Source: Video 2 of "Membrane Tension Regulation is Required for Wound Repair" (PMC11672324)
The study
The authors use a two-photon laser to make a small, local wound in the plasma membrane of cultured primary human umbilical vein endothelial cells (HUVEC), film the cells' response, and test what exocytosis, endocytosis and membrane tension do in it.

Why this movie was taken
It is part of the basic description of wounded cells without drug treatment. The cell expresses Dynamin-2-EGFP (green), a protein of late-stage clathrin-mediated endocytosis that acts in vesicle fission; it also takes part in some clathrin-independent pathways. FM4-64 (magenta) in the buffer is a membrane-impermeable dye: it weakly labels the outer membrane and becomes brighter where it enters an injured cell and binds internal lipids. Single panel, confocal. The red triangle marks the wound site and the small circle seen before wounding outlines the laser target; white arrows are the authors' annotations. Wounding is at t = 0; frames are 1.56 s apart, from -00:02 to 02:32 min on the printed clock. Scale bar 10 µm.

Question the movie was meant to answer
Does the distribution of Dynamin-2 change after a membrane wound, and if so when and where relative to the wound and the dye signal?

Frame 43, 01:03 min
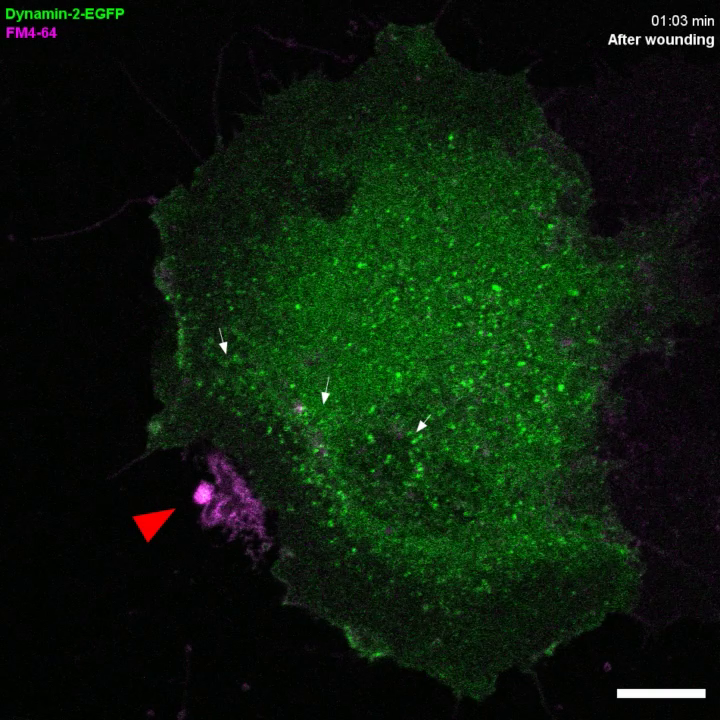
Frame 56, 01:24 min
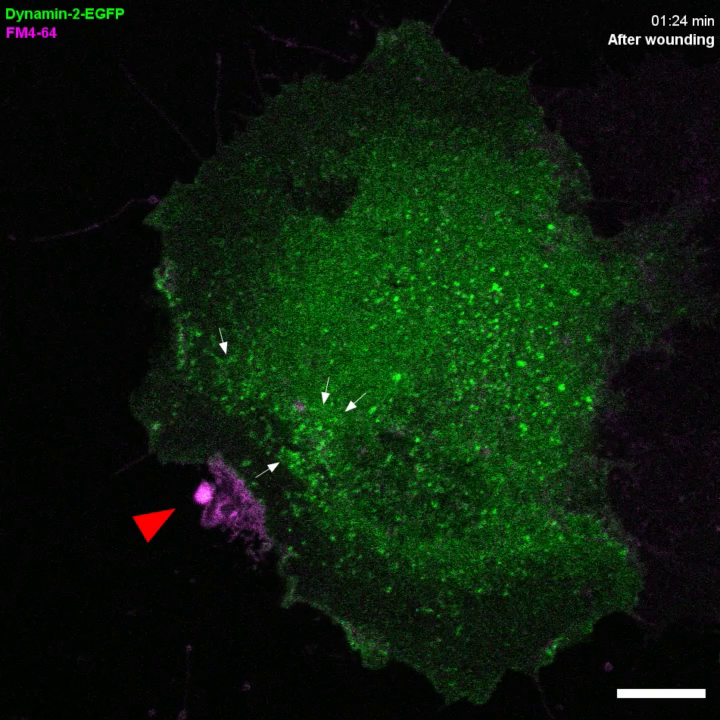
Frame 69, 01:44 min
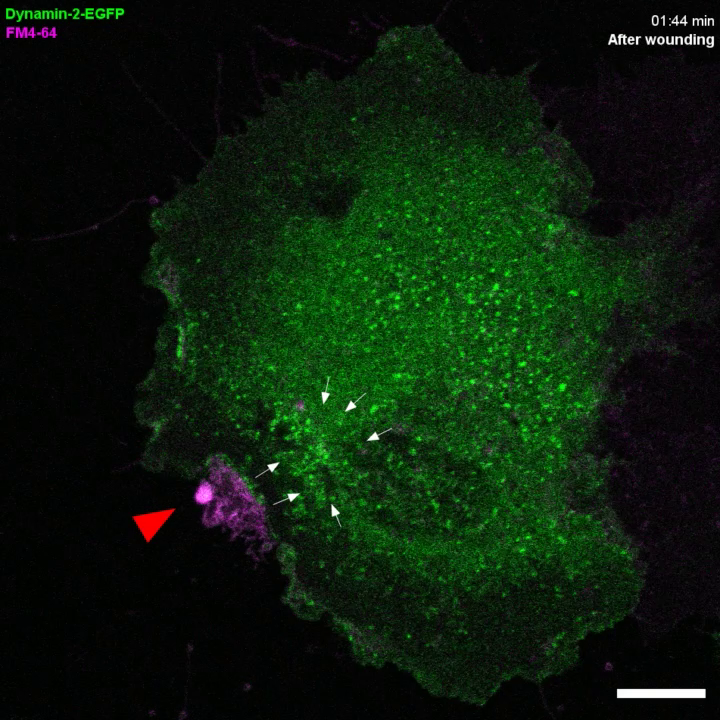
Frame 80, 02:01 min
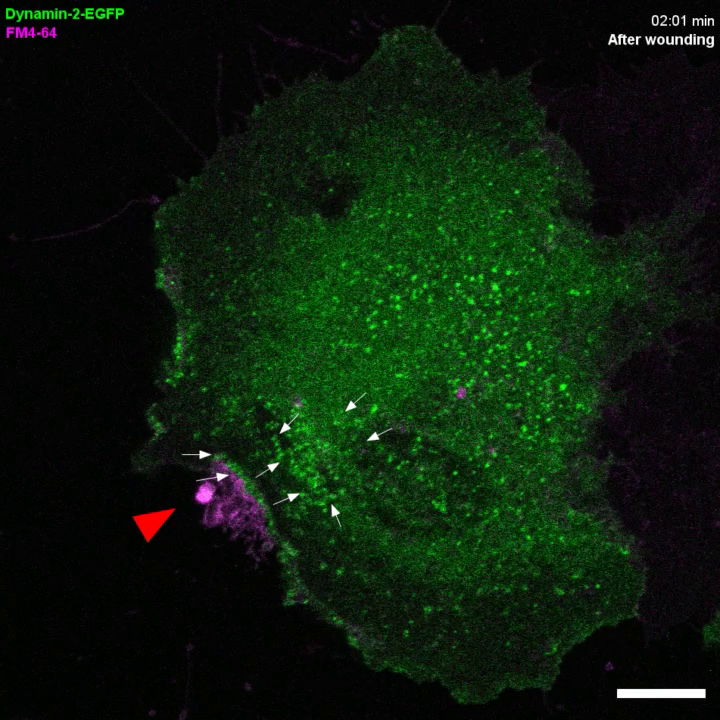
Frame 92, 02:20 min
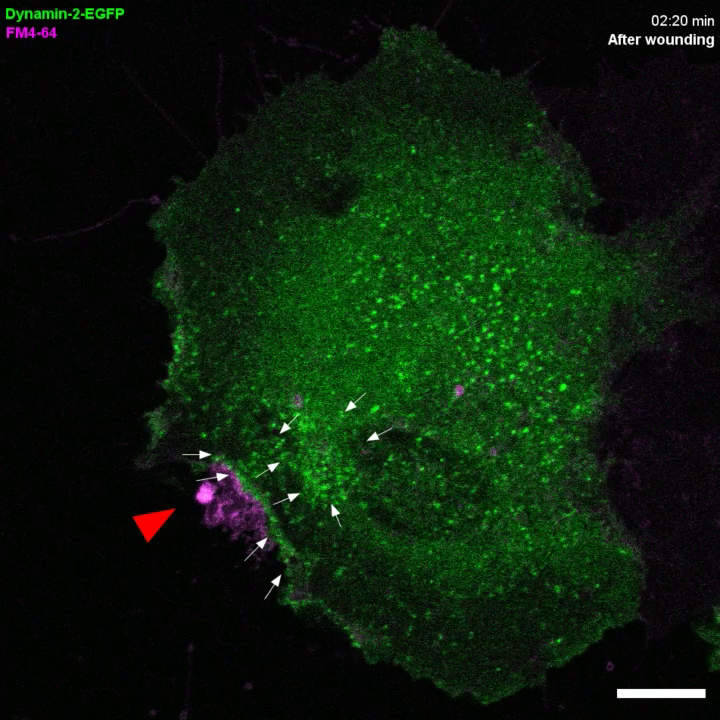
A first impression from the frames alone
Dynamin-2 enrichment is late, regional and set back from the wound. Seen: puncta exceed their starting level from about 00:50, after FM4-64 has levelled off, and build a dense patch of many small changing spots. The dye-bright spot stays uncoated and distant puncta are not visibly drained. Known: dynamin acts at scission necks, usually for seconds per site. Inference: the cell opens a sustained zone of membrane retrieval or trafficking where the cell body begins, not where the hole was. The offset could mark where exocytosis added membrane, where tension fell, or where an internal compartment sits. A rise in local cell height is an alternative.

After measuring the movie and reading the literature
Dynamin patch starts inland, then reaches the wound
In this one wounded endothelial cell, spots of the membrane-cutting protein dynamin-2 first became fewer, then reappeared in excess about 12-16 µm inside the cell, and over the next minute and a half new spots appeared closer and closer to the wound until its rim was lined too.

Untested first: uptake, a volume marker, calcium and a z-stack are all missing, so cause and mechanism are inference.

The dynamin patch is real in this cell, but the still-frame reader caught one moment of a moving process. Within about 6-14 s of the laser hit, detected dynamin-2 spots fall from 559 to about 345, most near the wound; part may be focus, since far contrast dips too. An excess then appears 12-16 µm inland. Half-rise is at 36-42 s there, 59-61 s at 8-12 µm, 92-100 s at 4-8 µm and 120 s within 4 µm, in the same order at four thresholds. The rim ends up lined. So the enrichment is not permanently set back, and it overlaps the last dye rise, which levels at about 47 s.

Locality is good but imperfect. Wound-sector density goes 13 -> 3 -> 32, while the adjacent sector rises transiently 12 -> 19 -> 12 and rim spots also increase up to 60-100° away. Spots themselves do not drift inward, although the linking recovers imposed drift; the front is new assembly or new visibility. At onset, spots multiply while diffuse signal is flat; later diffuse signal climbs from 39 to 53, so thickening may add to the patch.

Other cells narrow the claim. A set-back excess is seen in both quantified amphiphysin movies (S1, S5), but in only 1 of 3 dynamin-2 cells: in S4 the excess lies within 5 µm, and S6 mostly returns to its start. A shift towards the wound is present in part in 4 of 4 quantified movies, yet S1 has one band out of order and S5 spreads both ways. Early dynamin loss near the wound occurs in 3 of 3 dynamin cells. AP-2 persisted better in the single cell that has it, but the dynamin channel also dimmed there. Early transferrin-receptor spots avoid 4-8 µm in S5, supporting an exocytosis-set offset; S6 does not show this.

The source paper already reports late local endocytosis in a 'wave-pattern', plots it by distance with an early dark interval, shows a flat low-power control, and draws endocytosis inland at 40-50 s and at the wound by 60 s-2 min. Calcium-triggered dispersal of dynamin-2 puncta is known in other cells. What remains is a finer measurement of direction, the lack of spot transport in one cell, and attention to the early loss. Fig 2 was read only through its legend.

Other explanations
1. Recovery from early, calcium-like dynamin dispersal, latest where exposure was greatest (0.45 as a contributor). For: early loss in 3 of 3 Dyn2 cells; outer bands recover first; S6 mainly returns to start. Against: recovery alone does not give 3x (main) and Amph1, not punctate beforehand, also appears inland first. Calcium was not imaged.
2. Local thickening or focus change (0.2 as sole cause). For: wound-sector diffuse green goes 45 -> 39 -> 53, rising as the patch becomes dense. Against: at onset spots rose 3 -> 11 -> 23 while diffuse stayed 40 -> 39 -> 39. Single plane; not excluded for the late patch.
3. Internal recycling or Golgi compartment beside the nucleus (0.1). For: the densest patch lies there. Against: the rise reaches the rim.
4. Existing spots carried to the wound (0.05). Against: no inward drift, with a working control.
5. Dye bleed-through at the rim: dye structure is visible in green; dye-bright pixels were excluded, dimmer ones cannot be.

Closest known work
Nearest: PMC11672324 (source, opened). Same: late, local Dyn2/Amph1 puncta, 'wave-pattern', Fig 7 inland then at the wound. Left as new: measured direction in finer bands, no spot transport, early loss pointed out.
PMC8371123 (opened, passages): Ca/ionomycin disperses Dynamin2-GFP puncta through TMEM16F in HEK/MEF cells; same kind of event as the early loss, but global, not a local wound.
PMC12975127 (opened, passages): yeast laser damage, exocytosis early and clathrin endocytosis late, over 5-25 min; no inward front in the passages.
Abstract only: PMC10161044 (HUVEC early endosome exocytosis), PMC10667805 (focal injury inhibits endocytosis), PMC3776555 (caveolar repair).

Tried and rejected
Corrected on re-reading a check: control sectors are not all flat; the 30-60° neighbour rises transiently and the rim rise reaches 60-100°. Withdrawn: 'late rise 5 of 5' and 'set back first 4 of 4'. Thickening as the trigger: disfavoured at onset, not excluded later. Spot transport: rejected with a control. Image-correlation flow: discarded, the static arrow mask can lock it to zero. TfR offset: 1 of 2 movies only. S5, S6 and S4 wound centres were read by eye from the frame sheets, so their inner bands carry an error of a micrometre or so (estimate). Five literature searches returned no inward dynamin front after wounding; a sixth was not run.

